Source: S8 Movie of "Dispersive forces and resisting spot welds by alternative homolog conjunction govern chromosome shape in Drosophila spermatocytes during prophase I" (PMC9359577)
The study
The authors image Drosophila melanogaster spermatocytes with normal or rearranged chromosomes to study how chromosomes are arranged in the nucleus and how homologs stay linked until the first meiotic division (M I). Fly male meiosis has no crossovers.

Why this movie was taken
It follows one live spermatocyte, in a cyst released from a dissected testis, through M I. The cell is heterozygous for T(2;3)ftzRpl, a reciprocal translocation between the large autosomes 2 and 3, whose four chromosomes are expected to pair as one group (a quadrivalent). Magenta: His2Av-mRFP (chromatin). Green: Cenp-A/Cid-EGFP (centromeres). Software spheres mark tracked centromeres: red, X and Y; green, chromosome 4; yellow and blue shades, chromosomes 2 and 3 (the 2 versus 3 assignment may contain errors). Thin lines appear to be recent tracks. Single panel; spinning disc confocal z stacks, about 10 s apart; printed clock 0:00 to 70:17, apparently min:sec. Scale bar 2 µm.

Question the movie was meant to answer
How do the chromatin and centromeres of the translocation group change shape and position during M I, and to which side does each centromere go?

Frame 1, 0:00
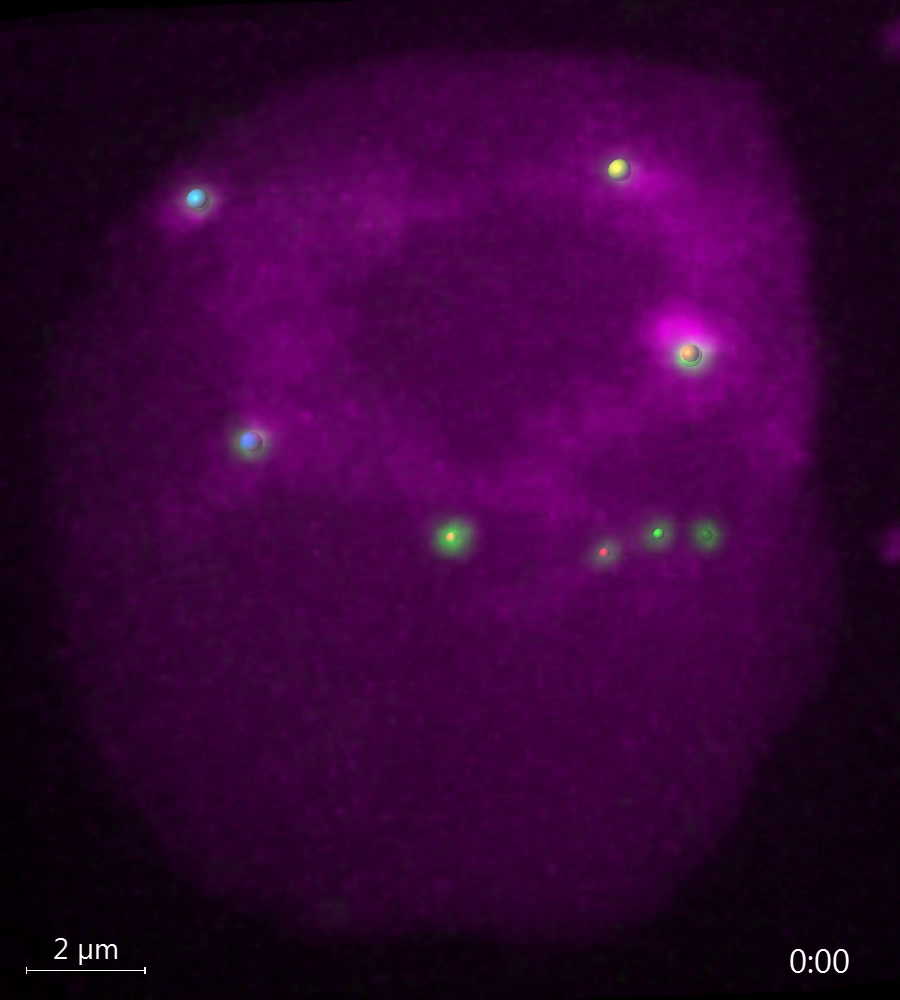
This primary spermatocyte is preparing to separate homologous chromosomes at M I without crossovers. In normal fly males, autosomal homologs are held together by a conjunction complex that includes SNM, MNM and UNO, with Teflon needed on autosomes. Sister centromeres act as one unit, so each homolog can attach to one pole, and the linkage resists spindle pull until anaphase. Here the reciprocal translocation means that two normal and two rearranged chromosomes share homology in segments, so all four should join as a quadrivalent. Tension can be balanced in several ways: alternate segregation gives balanced products, while adjacent segregation gives duplications and deficiencies. The tracked centromeres will show which occurs.

The cell now appears to be in late prophase I, before chromosome condensation. His2Av is spread as faint, broad chromatin through what is probably the large nucleus, about 13 µm across, with one dense patch beside a 2/3 centromere, likely pericentromeric heterochromatin. The four Cid-marked 2/3 centromeres lie micrometres apart around a weakly labelled loop of chromatin, which may be the extended translocation group, although a projection cannot prove the connections. The X, Y and both fourth-chromosome centromeres lie along one side of this loop. No spindle-driven alignment is evident.

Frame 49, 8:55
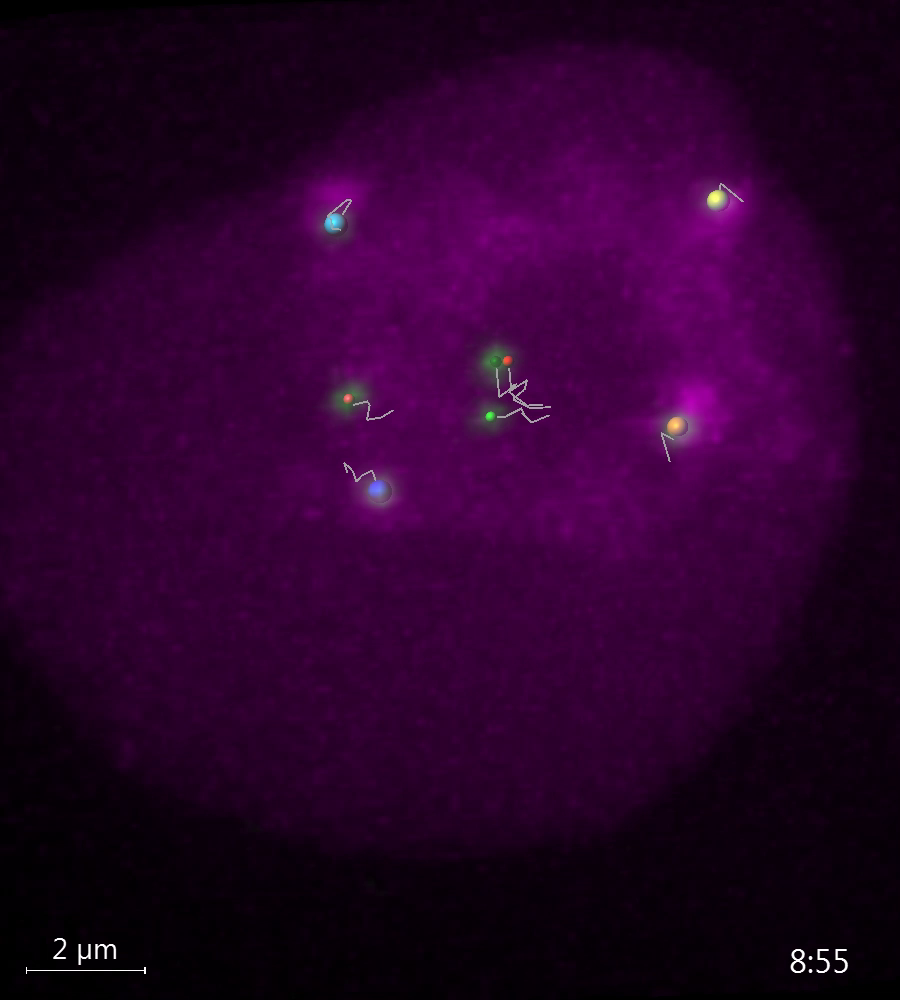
The spermatocyte is still in prophase I: its chromosomes are moving, but they have neither condensed nor come under opposed spindle pull. His2Av chromatin stays diffuse, and the four 2/3 centromeres still sit at the corners of the same loose territory, consistent with one linked group. Their spacing changes, though. The centromere with the dense heterochromatin travels about 2 µm in the first 90 s, faster than its neighbours, then wanders back and forth. The nuclear outline also tilts and changes shape, so some of the shared drift is probably whole-nucleus movement. Cytoplasmic microtubules pulling on the envelope could cause both, but they are unlabelled here.

Both fourth-chromosome centromeres and one sex-chromosome centromere first jostle near that 2/3 centromere, then move away together to the chromatin-poor centre. Their place beside the loop was therefore not fixed. The other sex-chromosome centromere remains apart, which need not mean X–Y separation, since fly X and Y normally pair through rDNA.

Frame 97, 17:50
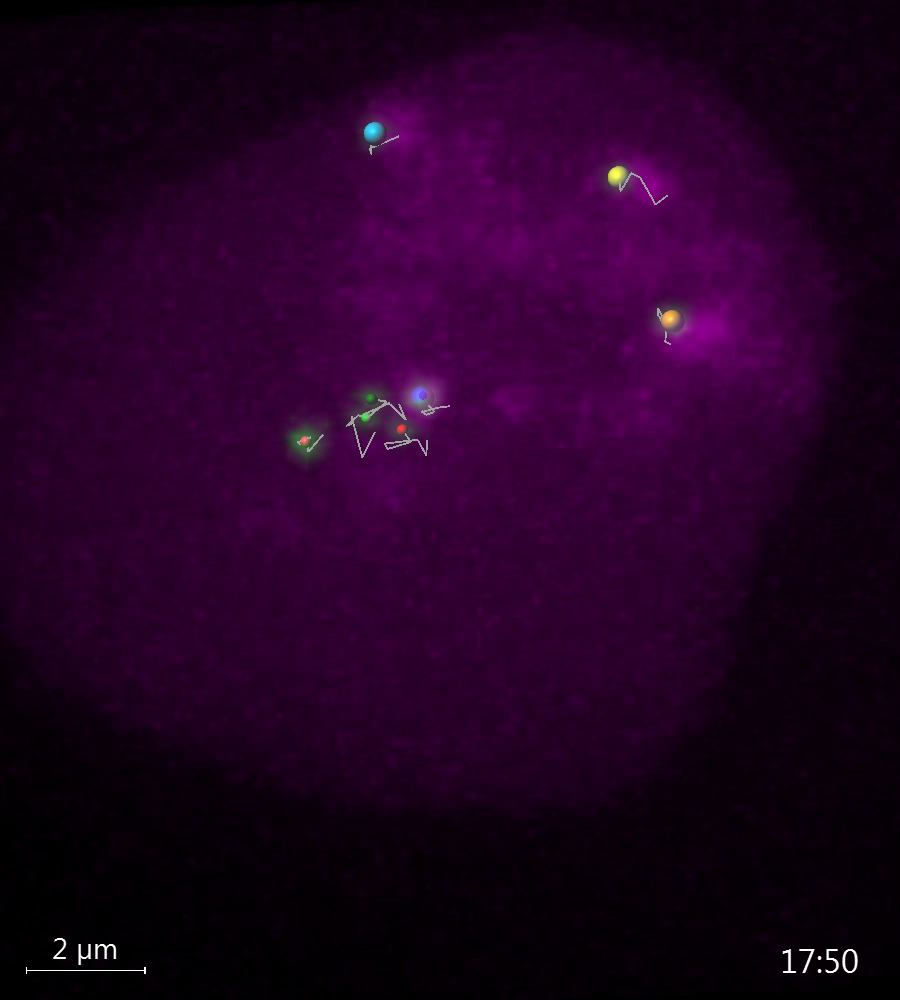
The spermatocyte remains in prophase I, and its translocation territory is being remodelled without condensing. The four 2/3 centromeres still frame one diffuse His2Av territory, but the two on its far side, away from the X, Y and fourth-chromosome centromeres, draw from about 4 to 2.6 µm apart in projection. The central chromatin-poor gap becomes less distinct by 17:50. Tilting of the nucleus, whose outline dents and reshapes, could contribute.

The 2/3 centromere nearest the small chromosomes and the group of both fourth-chromosome centromeres and one sex-chromosome centromere meet within 90 s, each side covering more than 1 µm, and then stay together. That group is loose: the sex-chromosome centromere accompanies one fourth-chromosome centromere until 13:23, strays about 1 µm by 14:52, then returns. Such reversibility argues against rigid attachment and suggests proximity or flexible tethering.

Centromeres also shift relative to their dense, probably pericentromeric, chromatin; one briefly separates from it by nearly 1 µm. These offsets share no common axis, so spindle pull remains unlikely.

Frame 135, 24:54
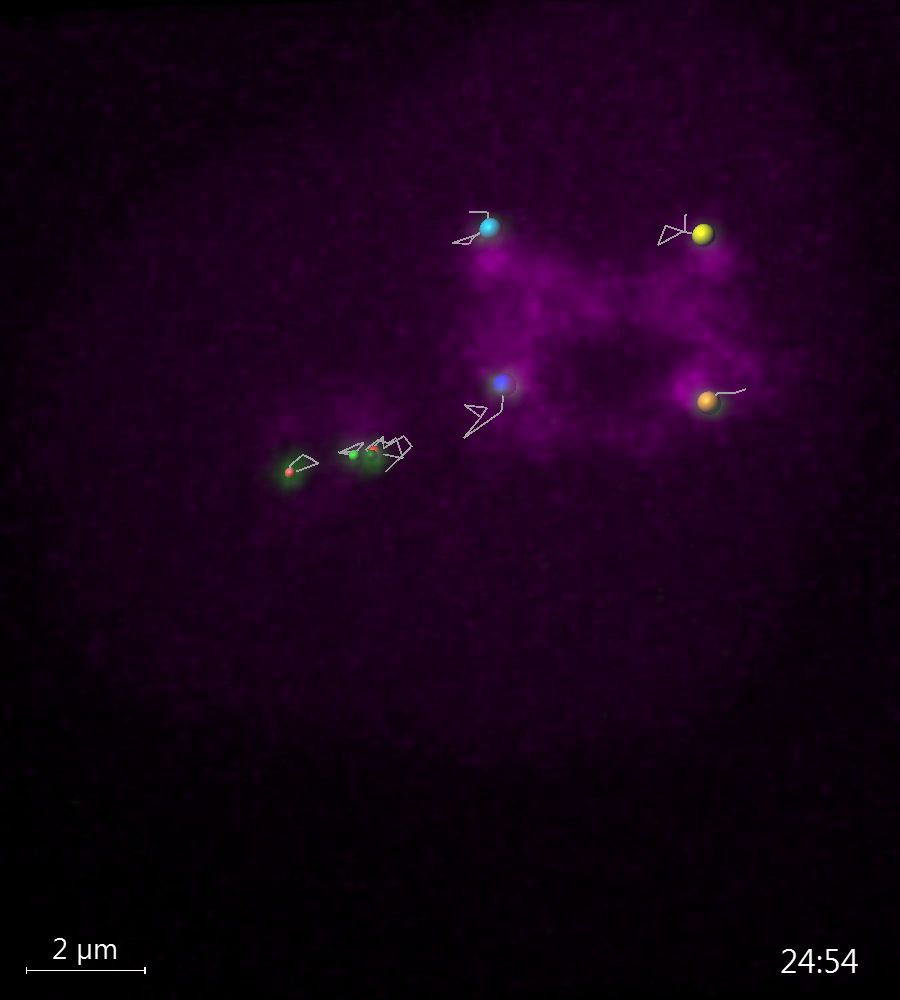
The spermatocyte now starts to leave prophase I: its chromosomes condense and the nucleus begins to lose its barrier. Diffuse nuclear His2Av falls faster from about 22:20 and has lost more than a third of its level by 24:54, although the nuclear outline can still be seen. Unbound histone is probably escaping through a permeabilising envelope; in fly male meiosis the envelope opens near the centrosomes but persists along its sides [PMC5957430].

The translocation territory gradually tightens and brightens, most strongly in the last minute. It becomes a chromatin frame around an emptier middle, with a 2/3 centromere at each corner. This strongly supports a single linked quadrivalent, although the projection cannot trace each arm. The side nearest the X, Y and fourth-chromosome centromeres shortens from about 4.5 to 2.6 µm. After 22:29, its 2/3 centromere pulls away from that cluster, confirming that their association was temporary.

Several 2/3 centromeres lie at the outer edge of their dense chromatin, but they already did so by about 20 min, while the nucleus was intact. In normal spermatocytes, microtubules stay out of the nuclear interior for several minutes after the histone signal is lost [PMC5957430]. These offsets therefore probably reflect how condensing chromatin is arranged around each centromere, not spindle pull. Bipolar alignment is not evident, so segregation cannot be predicted.

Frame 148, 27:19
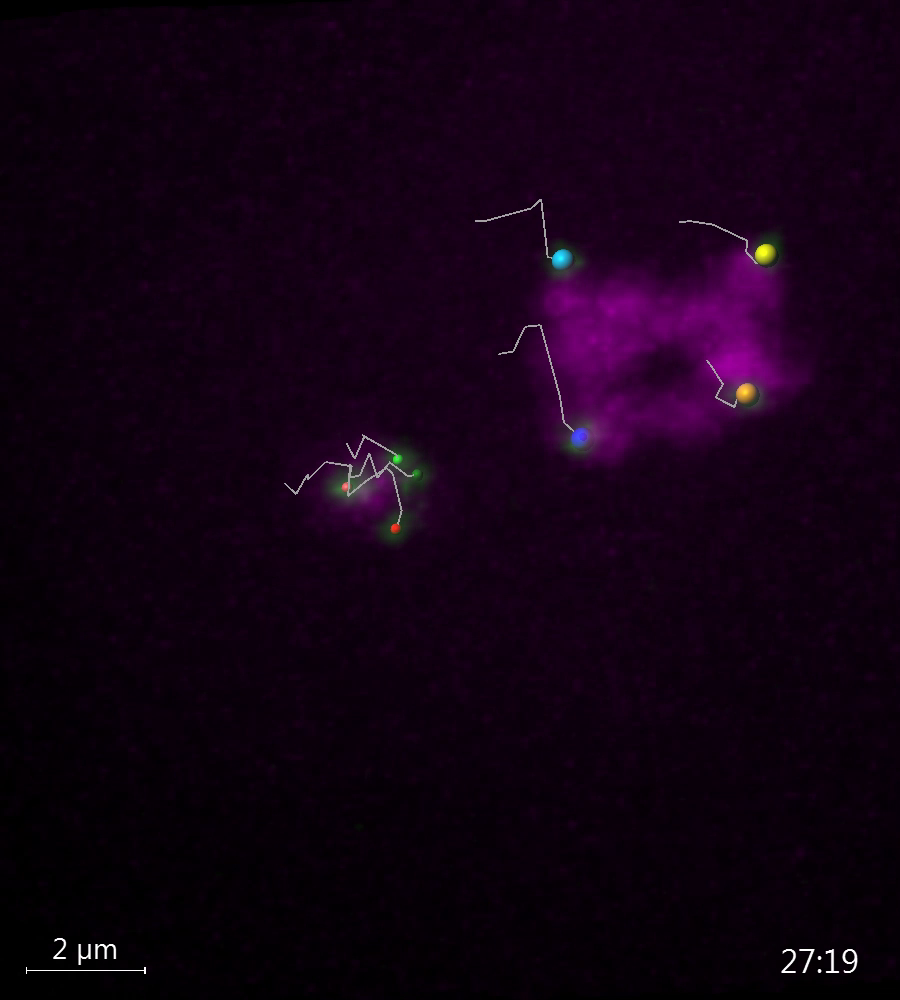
The spermatocyte has probably entered prometaphase I: its chromosomes keep condensing, and microtubules are likely starting to pull on kinetochores. Diffuse nuclear His2Av keeps falling and is near background by 27:19; its boundary remains recognisable until about 25:38, so the barrier is lost over several minutes.

The quadrivalent becomes denser and its central gap shrinks, while a 2/3 centromere remains at each corner. After 26:34, the 2/3 centromere nearest the X, Y and fourth-chromosome group travels about 2 µm in 45 s, including a jump of about 1.2 µm between successive time points. It moves from the side of the chromatin frame to lead a corner. In normal spermatocytes, rapid kinetochore-led jumps also begin a few minutes after nuclear envelope breakdown and mark the first microtubule contacts [PMC5957430]. The other three shift less, in broadly similar directions, suggesting pull transmitted through a flexible linked group, though whole-complex drift may contribute.

The X, Y and fourth-chromosome centromeres gather more compactly, then one sex-chromosome centromere moves outward from the fourths. Opposed, stable orientation is not yet established, so the segregation pattern remains open.

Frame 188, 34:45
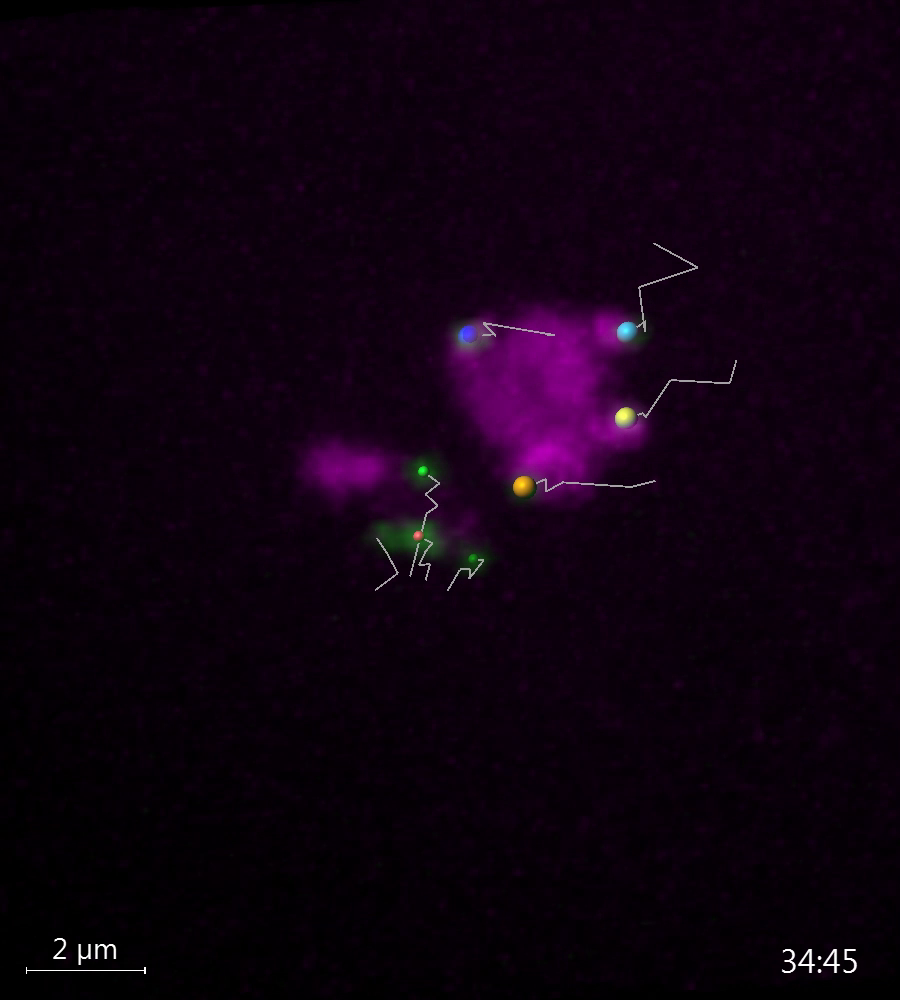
The spermatocyte is in prometaphase I, and its translocation group behaves as one flexible body under pull that is not yet organised into two sides. Its chromatin condenses, and the central gap is no longer resolved by 34:45, though tilt could also hide it. As the group turns by roughly a quarter circle, its four 2/3 centromeres keep the same order around it, which strengthens the case for a linked quadrivalent. From about 29 min, centromeres lead out knobs of probable pericentromeric chromatin in different directions, as expected if kinetochores attach to microtubules individually.

After 33:27, the quadrivalent moves about 1.8 µm toward the X, Y and fourth-chromosome group. More than half of this comes at 34:12 as one hop: all four 2/3 centromeres shift 1.0–1.2 µm in the same direction within about 11 s, as a linked group should when pulled as a whole. The two 2/3 centromeres farthest from the small chromosomes close from about 2.5 to 1.4 µm apart in projection, perhaps a reorientation.

By 33:27, the sex-chromosome and fourth-chromosome centromeres lie to one side of the neighbouring chromatin mass, perhaps pulled mainly one way. One sex-chromosome marker is missing at 34:45. Stable bipolar orientation is still not evident.

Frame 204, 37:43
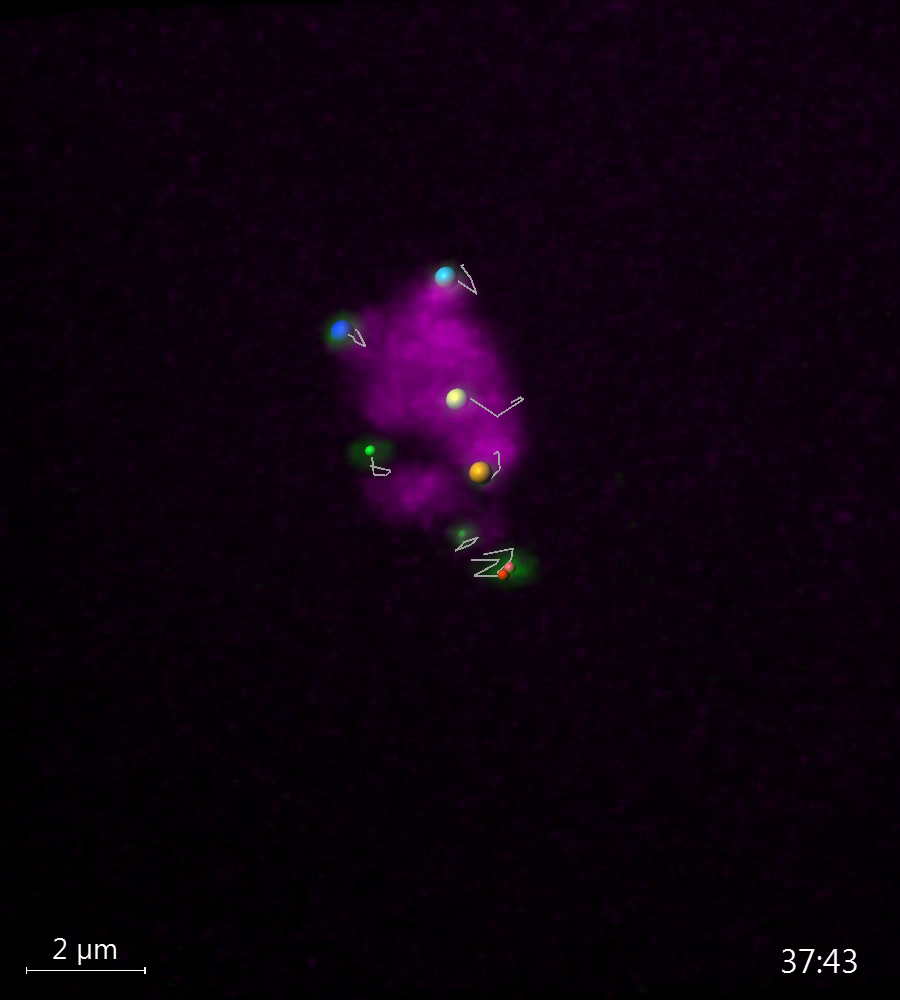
The quadrivalent is reorienting in prometaphase I and approaches a two-against-two arrangement, as expected when opposing kinetochores begin to balance. At 35:19, one of the two centromeres that had drawn together jumps about 2.3 µm in one time step, to about 1.4 µm from the 2/3 centromere on the other side, so that earlier approach was temporary. Its former partner first reaches beyond the chromatin, then at 35:53 crosses it by about 2.6 µm toward the same side. It reverses within the next time step, ending about 0.9 µm from the remaining 2/3 centromere by 36:04. Its Cid signal travels with the marker, so the crossing is real, though depth could change its length. In other spermatocytes such kinetochore-led jumps, with occasional reversals, reflect transport along microtubules and release of unstable attachments [PMC5957430]. The chromatin elongates, and most 2/3 centromeres then move less, suggesting more stable attachments.

Neighbours in the cyclic order are now grouped, each pair in one colour family, although the centromere that crossed still lies inward of its partner. If the shades are correct and the spindle follows this axis, this leans toward homologous centromeres going together (adjacent-2), but both are uncertain.

The missing sex-chromosome marker returns, and the X and Y centromeres then converge on one side of the smaller chromatin mass. They therefore show no opposed pull yet. The fourth-chromosome centromeres remain about 2 µm apart.

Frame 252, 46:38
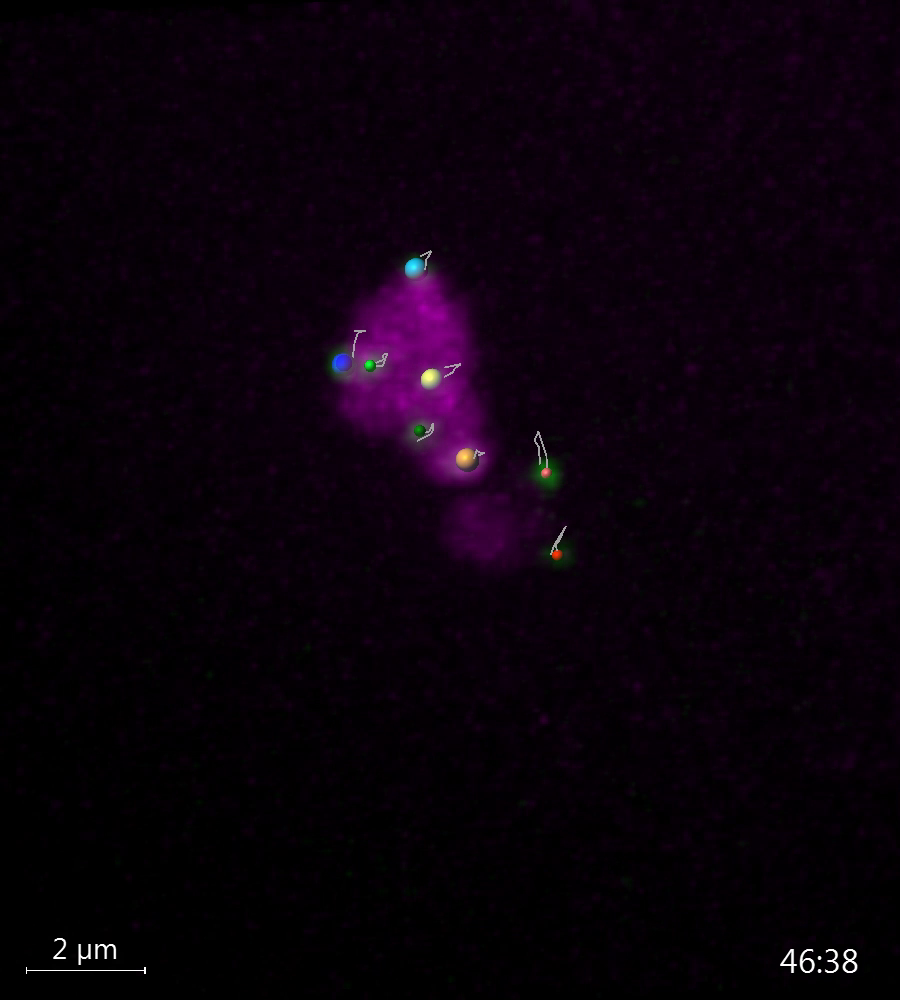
The spermatocyte remains in prometaphase I: its quadrivalent loses its brief two-against-two grouping while the smaller chromosomes are still orienting. One shade-matched pair of 2/3 centromeres draws to within about 0.6–1 µm around 38:40. Its inner member then slips back along the chromatin and from about 40 min stays close to midway, about 1.5–1.8 µm from its partner and 1.5–1.9 µm from the nearest centromere of the other pair. The two outermost centromeres stay about 3.3 µm apart with only small movements, which suggests opposed attachments resisted by intact linkage. The midway centromere may be pulled from both sides, weakly attached, or shifted in depth, so it cannot yet be given a pole. No homologs have separated.

Both fourth-chromosome centromeres leave the smaller chromatin mass and travel along the quadrivalent. One arrives by 39:12; the other follows more gradually. The mass left behind is therefore probably mainly the X–Y bivalent. The fourths overlap the quadrivalent in projection, which need not mean they are attached to it.

The X and Y centromeres stay close until 42:11, then separate to about 1.4–1.8 µm after 45 min, roughly along the quadrivalent's long axis. They may be starting to attach to opposite poles, but both still lie on one side of their chromatin, so stable biorientation is unproven.

